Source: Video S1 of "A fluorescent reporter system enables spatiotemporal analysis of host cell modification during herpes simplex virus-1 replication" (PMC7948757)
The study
The authors built a herpes simplex virus-1 (HSV-1, KOS strain) carrying two fluorescently tagged viral proteins, to read out the state of infection in single cells and relate it to changes in host cell organelles and cytoskeleton.

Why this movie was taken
To check that the reporter virus works in living cells. Human foreskin fibroblasts (HFF-hTERT) were infected with eYFP-ICP0/gC-mCherry HSV-1 (3 PFU per cell is the paper's default; not stated for this movie). ICP0 is a viral regulatory protein; glycoprotein C (gC) is a virion envelope protein. Three panels: left, cyan, apparently eYFP-ICP0; middle, magenta, apparently gC-mCherry; right, the merge. The colour assignment is inferred, as the panels are unlabelled. Live widefield imaging, 60x oil objective, 37 °C, one image every 20 min for about 12 h. The printed clock runs from 3.5 to 15.2 hour (hours post infection). Scale bar length is not stated for this movie. There is no separate marker for the nucleus or other organelles.

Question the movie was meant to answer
When and where in an infected cell does each of the two tagged viral proteins appear, and does its distribution change over time?

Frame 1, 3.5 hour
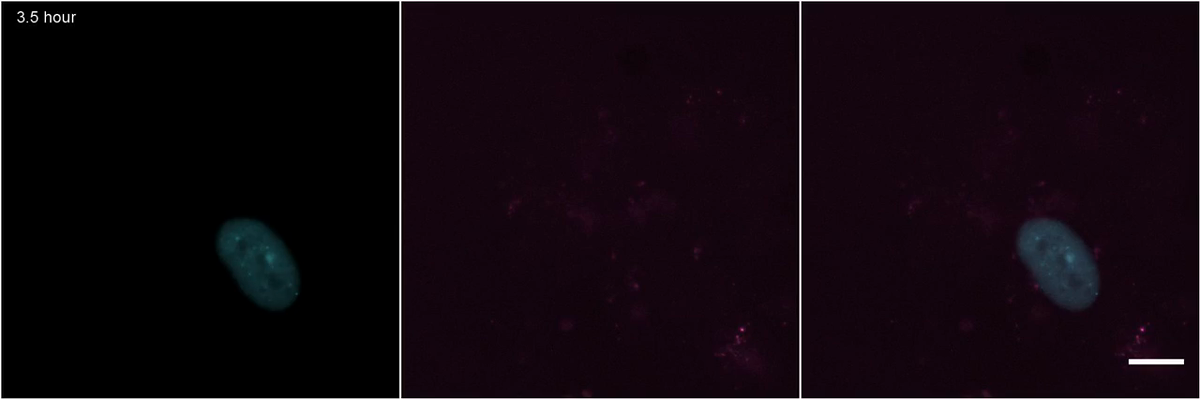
A human fibroblast is being taken over by HSV-1, whose genes switch on in a cascade. From other work, the capsid delivers viral DNA into the nucleus, and immediate-early proteins come first. Among these is ICP0, a ubiquitin ligase that directs destruction of PML-body components and other restriction factors that would silence the genome. Glycoprotein C is a late product whose strong expression depends on viral DNA replication. It is made in the ER, passes through the Golgi, and ends up in virion envelopes and the plasma membrane. The two tags should therefore mark early and late stages in one living cell, and the movie asks when and where each appears.

At 3.5 hours one cell is clearly in the early stage: eYFP-ICP0 fills an oval compartment that must be the nucleus, with no detectable cytoplasmic signal. Within it, ICP0 is spread through the nucleoplasm, gathered in several bright foci, and excluded from darker patches, probably nucleoli. The foci may be PML-associated sites or viral genomes, but neither is labelled. gC-mCherry shows only faint scattered specks, with no organised perinuclear or surface pool. These could be incoming virions or autofluorescent lysosomes, so late expression is not yet evident here.

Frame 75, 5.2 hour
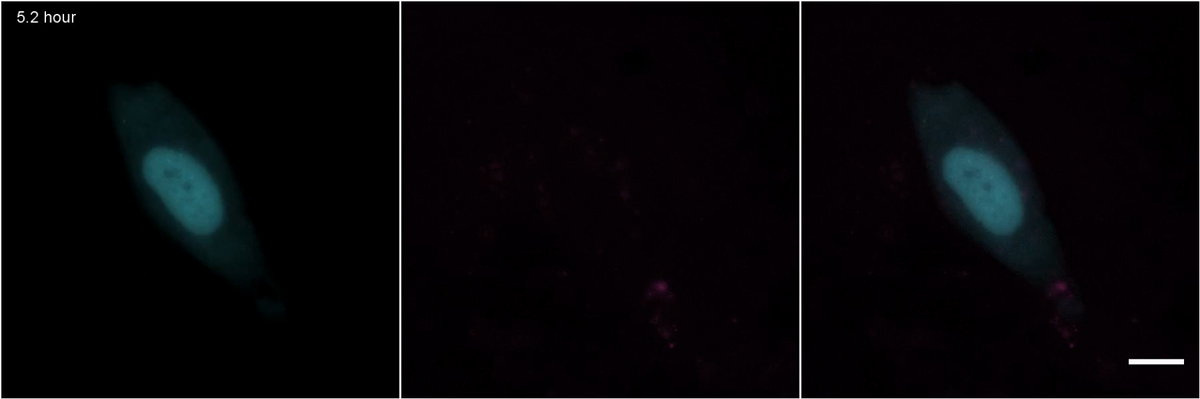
The infected fibroblast is making more ICP0, which is now changing place, first within the nucleus and then beyond it. The bright ICP0 foci are mostly gone by 3.8 hours, with one or two points lingering past 4.2, leaving an even nucleoplasmic pool that still spares the probable nucleoli. In other work, ICP0 first gathers at PML bodies and then disperses as PML is degraded. That probably explains the loss here, though PML is not labelled.

From about 4.2 hours ICP0 also becomes detectable in the cytoplasm, and by 5.2 it outlines a spindle-shaped cell. The nucleus brightens meanwhile and stays far brighter, so this is not a net emptying of the nucleus. Export may be starting, or new synthesis may be outpacing import or retention.

gC-mCherry still shows no clear perinuclear pool. The specks by the cell's trailing tip were there at 3.5 hours, so their slightly brighter clump is weak evidence of late expression.

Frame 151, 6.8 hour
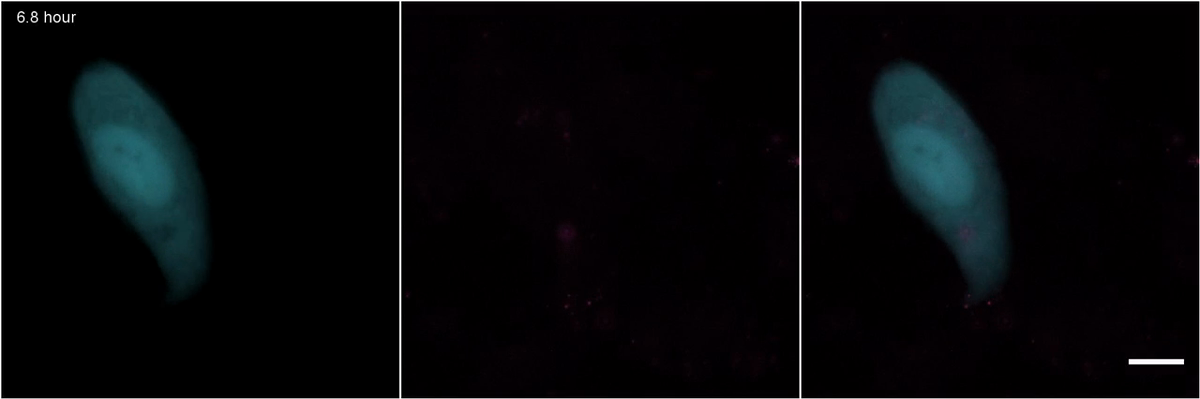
The fibroblast is filling its cytoplasm with ICP0 while its nuclear pool stops growing. The nuclear signal holds at about its 5.2-hour level while the cytoplasmic signal roughly doubles, so by 6.8 hours the nucleus is no more than about twice as bright as its surroundings. Total ICP0 keeps rising, so synthesis continues; the new protein may be exported, retained in the cytoplasm, or left outside a nucleus whose binding sites are full, and a plateau alone cannot separate these. In other work, ICP0 moves to the cytoplasm once viral early proteins are made, even when viral DNA replication is blocked (PMC2882321). Cytoplasm above and below the nucleus adds to this widefield signal, so the true nuclear pool may already be falling. A small ICP0 speck is visible beside the nucleus at 5.8–6.2 hours.

The cell's blunt end becomes smooth and its thin tail is drawn in, shortening the visible cell by about a tenth after 5.5 hours. This suggests weakening adhesion or cytoskeletal change; cytoplasmic ICP0 dismantles microtubules in other work (PMC2882321), which could contribute. A thicker cell would also brighten the cytoplasm.

The gC-mCherry clump rounds up and moves from the tip toward the nucleus, in an ICP0-poor patch. It dims by about a third but persists at 6.8 hours. It is probably a vesicle or lysosome cluster carried inward; late gC synthesis is still not evident.

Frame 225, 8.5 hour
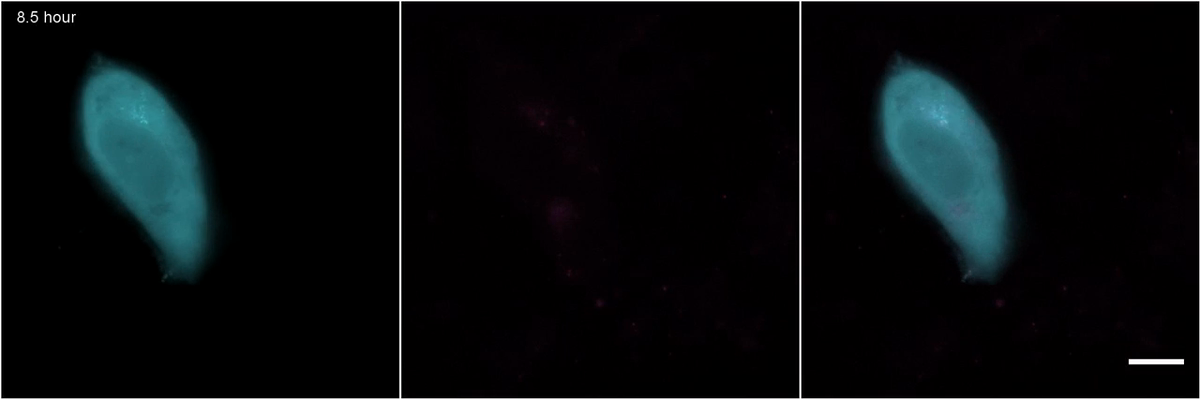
The fibroblast completes the inversion of its ICP0 distribution: nucleus and cytoplasm become almost indistinguishable at 7.5–7.8 hours, then the nucleus stands out as a darker oval by 8.5. Cytoplasmic signal near the blunt end about doubles from 6.8 hours while the nucleus stays level, so ICP0 is probably still being synthesised but is exported or held outside. Overflow from a saturated nucleus would not leave it dimmer than the cytoplasm.

ICP0 also starts concentrating beside the nucleus, toward the blunt end. A speck or two at 7.2–7.5 hours gives way to scattered puncta at 7.8 and a bright cluster by 8.2–8.5. This could be a Golgi-associated or virion assembly site, since ICP0 is a tegument component in other work (PMC2882321). However, cytoplasmic ICP0 also forms mobile bodies when the late programme is crippled by loss of the viral activator ICP4 (PMC2882321), so clustering alone does not show assembly.

Faint gC-mCherry specks gather in the same region by 8.2. They may be the first gC in the secretory pathway. YFP bleed-through is an unlikely source, because the ICP0-bright nucleus gave almost no signal in the gC channel earlier. Similar specks were there before, though, so late expression remains unproven. The older round gC-channel body persists on the tail side of the nucleus.

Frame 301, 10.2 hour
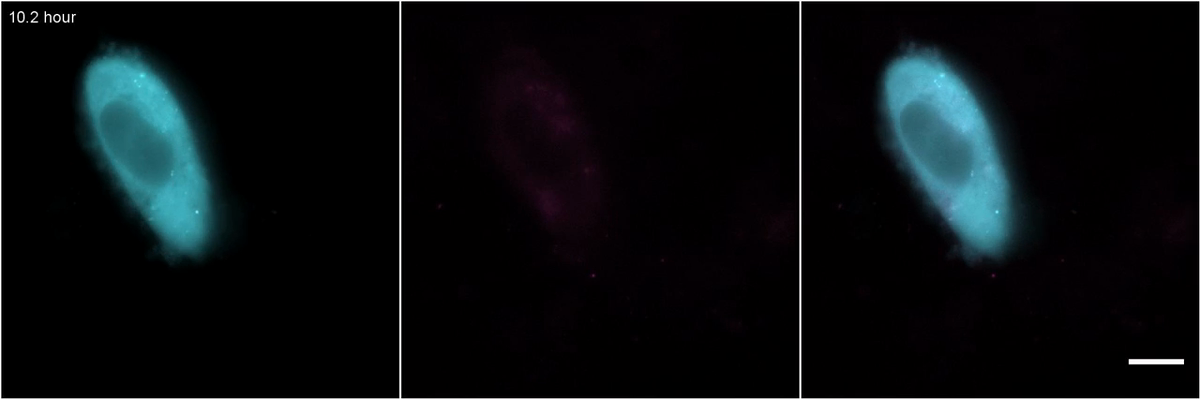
The fibroblast now enters late gene expression, with ICP0 concentrated outside its nucleus. gC-mCherry develops a weak cytoplasmic haze around a dark nucleus from 9.2–9.5 hours, with brighter patches beside the nucleus, fitting early gC in ER and Golgi membranes. Whole-cell gC signal nearly doubles from 9.2 to 10.2 hours while ICP0 rises only about a tenth, and the ICP0-bright nucleus earlier gave almost nothing in the gC channel. YFP bleed-through therefore cannot explain the haze.

Cytoplasmic ICP0 keeps brightening, more slowly after 9.5 hours, while the nucleus barely changes, which supports continued synthesis with export or cytoplasmic retention. Much of the remaining nuclear signal may be out-of-focus cytoplasm.

The ICP0 cluster comes to lie along the nuclear flank and persists to 9.5 hours, shrinks by 9.8, and is replaced by separate puncta near both cell ends and along the edge. These could be tegument-coated particles or vesicles moving outward, but 20-minute sampling cannot distinguish transport from dissolution and new assembly.

A large bleb appears at 8.8 hours and is gone by 9.2. Smaller protrusions then roughen the edge, probably reflecting weakened membrane–cortex attachment. The cell does not shorten during this period.

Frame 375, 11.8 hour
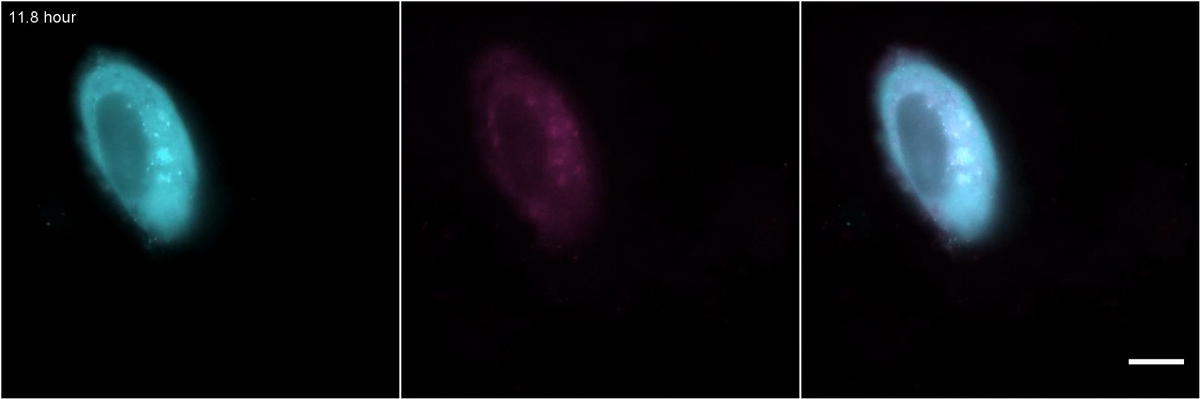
The fibroblast is now strongly in late gene expression. Whole-cell gC-mCherry signal rises about 2.6-fold from 10.2 to 11.8 hours, climbing steadily rather than in one step, and forms bright patches beside the nucleus. Diffuse cytoplasmic ICP0 peaks and levels off meanwhile. The haze and juxtanuclear patches fit gC passing through the ER and Golgi. From about 10.8–11.2 hours a thin gC-rich, ICP0-poor band also appears at the blunt tip, separated from the perinuclear gC by a dimmer arc. Some gC has therefore probably reached the surface or peripheral protrusions, although no continuous rim is visible.

ICP0 gathers again on one side of the nucleus, as puncta at 10.5 hours, a cluster by 10.8 and larger clumps by 11.8, in the same region as the gC patches. In a fixed fibroblast from the same study, tagged gC and ICP0 lie side by side in a similar cluster named the viral assembly compartment. This favours a site where tegument and envelope proteins meet, though widefield overlap cannot show virion envelopment and aggregates remain possible.

The nucleus is notched beside this cluster at 10.8–11.2 hours, then becomes smoother and narrower by 11.8. The cluster, or microtubule forces around a centrosome there, may press on a softened nuclear envelope. The cell meanwhile shortens by about a tenth.

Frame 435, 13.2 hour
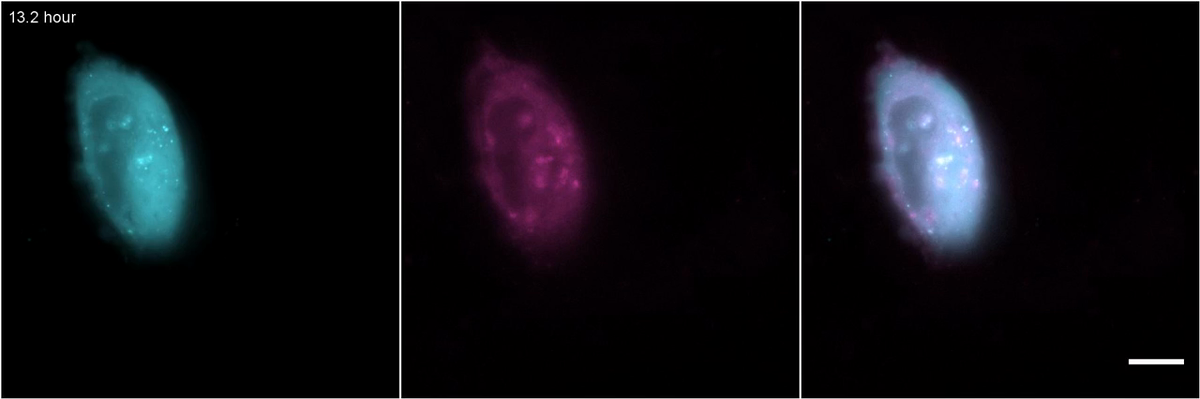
The fibroblast is deep in late expression: gC signal rises by about another two thirds from 11.8 to 13.2 hours, while ICP0 dims by about a tenth, through slower synthesis, turnover or bleaching.

gC outlines the nucleus more strongly, fitting ER and nuclear envelope, and brightens in juxtanuclear patches. From 12.2 hours the gC-rich, ICP0-poor material at the blunt tip becomes more prominent and also marks the other tip and one edge, probably gC at the surface, although no continuous rim is visible.

The juxtanuclear ICP0 cluster loosens at 12.5 hours, regathers by 12.8 and splits into separate bodies by 13.2. Some contain both proteins and others mainly one, so a dynamic trafficking or envelopment site is more likely than one static aggregate.

The nucleus is pinched at 12.5 hours and kidney-shaped by 12.8, again indented on the cluster's side. A gC-rich patch lies within its outline at 12.2, and at 13.2 blobs carrying both proteins do. They are probably cytoplasm and membrane pushed into envelope folds, or lying above or below the nucleus; renewed nuclear ICP0 foci would not explain the gC.

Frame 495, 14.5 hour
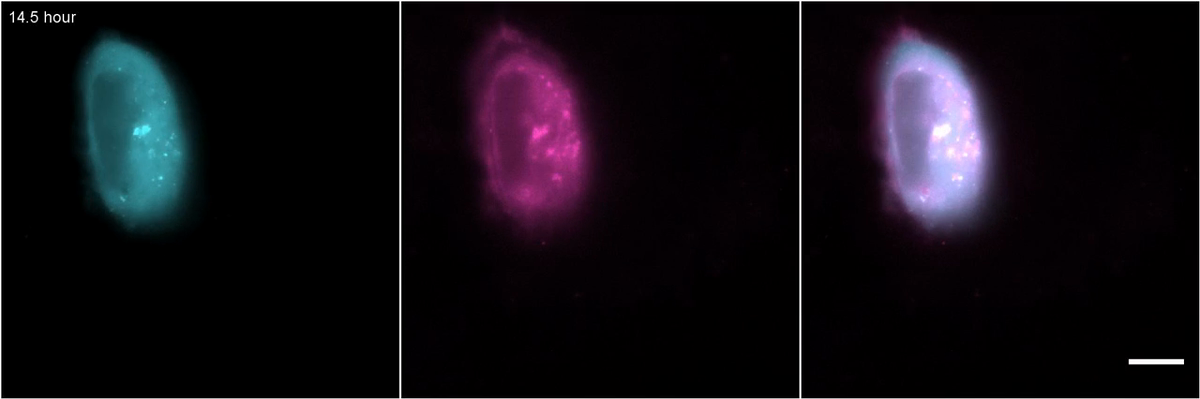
The fibroblast keeps building up gC while its ICP0 pool slowly declines: gC signal rises by about half from 13.2 to 14.5 hours and ICP0 falls by about an eighth, by turnover or bleaching. A gC-rich, ICP0-poor fringe now extends well beyond the cell body at one tip and along the edge nearest the nucleus. This strengthens the case for gC on the plasma membrane and its thin protrusions, although out-of-focus light broadens the fringe.

Beside the nucleus, the separate bodies merge into a compact cluster carrying both proteins, gathering at 13.5 hours and dense by 13.8–14.2. Nearby gC patches keep rearranging and are more widely scattered by 14.5. A persistent hub with changing satellites fits Golgi-derived membranes where tegument and envelope proteins meet, but virion assembly itself is not resolved.

The nucleus curves around this hub through 14.2, then has a straighter edge. The blobs within its outline vanish by 13.5. Another gC-rich patch appears at the nuclear edge at 13.8, lies within the outline at 14.2 and is gone by 14.5. Such turnover favours mobile membranes passing over or under the nucleus, rather than stable intranuclear bodies.

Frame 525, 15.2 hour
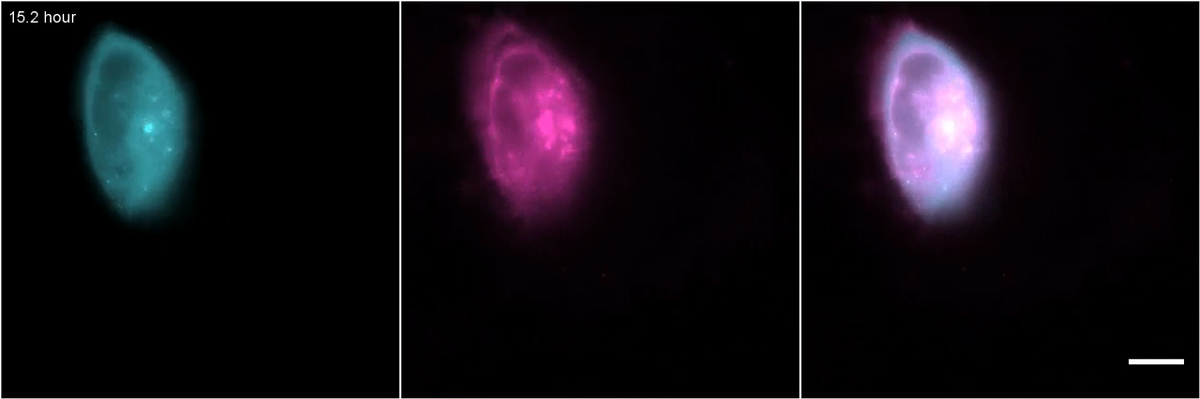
The fibroblast ends the movie with gC gathered into a large juxtanuclear pool. The ICP0/gC hub stays compact at 14.8 hours, but by 15.2 the gC around it has become a broad, bright mass, while ICP0 remains one main point with a few satellites. The two proteins therefore share this region without sharing every structure. Total gC signal grows by only about 8% in this step, no faster than before, so the mass does not mark a burst of synthesis. Golgi-derived membranes may be swelling or clustering, or the cell may have thickened or left focus; one final image cannot tell.

On the nucleus's tail side, where a gC-channel body had settled early on, a gC-rich, ICP0-poor patch enlarges by 14.8 hours, and another appears within the nuclear outline. By 15.2 the mass overlaps the nucleus and its outline is irregular, again fitting membranes pressing into or lying over a deformable nucleus.

Overall, ICP0 is nuclear first and mostly cytoplasmic by 8.5 hours; gC becomes convincing at about 9.5–10.2 hours, then builds up beside the nucleus and, from about 11 hours, probably at the surface. The cell remains intact, with no visible lysis.

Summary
HSV-1 expresses its genes as a cascade, and in other work ICP0 removes nuclear defences before late proteins such as gC build virions. In this fibroblast, ICP0 is confined to the nucleus at 3.5 hours, with bright foci that mostly disperse by 3.8. Cytoplasmic ICP0 becomes clear around 4.2 hours. The nuclear signal then plateaus from about 5.2 hours while the cytoplasm keeps brightening, matching the nucleus at 7.5–7.8 and clearly exceeding it by 8.5. Continued synthesis with export or cytoplasmic retention is the likely cause; in other work ICP0 relocates once viral early proteins are made (PMC2882321).

ICP0 puncta cluster beside the nucleus from about 8.2 hours and again from 10.8. A faint gC haze appears at 9.2 hours and rises steadily, about eight-fold from 10.2 to 15.2, while total ICP0 peaks near 11.2 and then loses about a quarter. gC outlines the nucleus, fills juxtanuclear patches and, from about 11 hours, forms an ICP0-poor fringe, fitting passage through ER and Golgi and probably to the surface. By 15.2 hours gC forms a large juxtanuclear mass around an ICP0-rich point. The cell shortens and its nucleus deforms, without visible lysis.

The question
The movie answers this clearly for the order of appearance and the broad redistribution, but only partly for exact locations and onset. ICP0 is already nuclear at 3.5 hours, so its onset is missed; it is shared between nucleus and cytoplasm at 6.8 and mostly cytoplasmic by 8.5–10.2. gC is possible as specks at 8.2–8.5 hours, first organised around the nucleus at 9.2, convincing by 9.5–10.2, and perinuclear with a probable surface fringe from about 11. YFP bleed-through is not a serious concern, because the ICP0-bright nucleus at 5–6.5 hours gave almost no signal in the gC channel; earlier specks and weak signal still blur the first gC. ER, Golgi and plasma membrane are inferred without markers, and widefield overlap cannot establish virion assembly. This is one cell: another fibroblast from the study, fixed at 7.5 hours and with amplified fluorescence, already shows a gC/ICP0 assembly compartment, so timing probably varies between cells.

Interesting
First, the nucleus indents beside the ICP0/gC cluster at 10.8–11.2 hours and is kidney-shaped by 12.8. The cluster or centrosomal microtubules may press on a weakened lamina, although in other work cytoplasmic ICP0 dismantles microtubules (PMC2882321), which would weaken the second idea. The deformation is clear; its cause is uncertain. Lamin, Golgi and tubulin markers with brief nocodazole treatment would test this.

Second, the juxtanuclear ICP0 cluster repeatedly forms, loosens and regathers, first appears before organised gC, and shares only some bodies with it. It may begin as ICP0 bodies and later become a trafficking or envelopment site; I am moderately confident that it is dynamic, less so of its function. Faster confocal imaging with capsid and trans-Golgi markers, then correlative electron microscopy, could distinguish envelopment from aggregates.

Third, the tail draws in from 5.5 to 7.5 hours, as ICP0 fills the cytoplasm and before gC is seen. Cell length then holds until about 10.2 hours, with a large bleb at 8.8, before the cell shortens again. ICP0-driven microtubule loss or weakened adhesion may explain the early change, but phototoxicity is possible and confidence is low. Mock-infected cells under identical illumination, tubulin, actin and adhesion reporters, and a viral DNA replication inhibitor would help separate the causes.

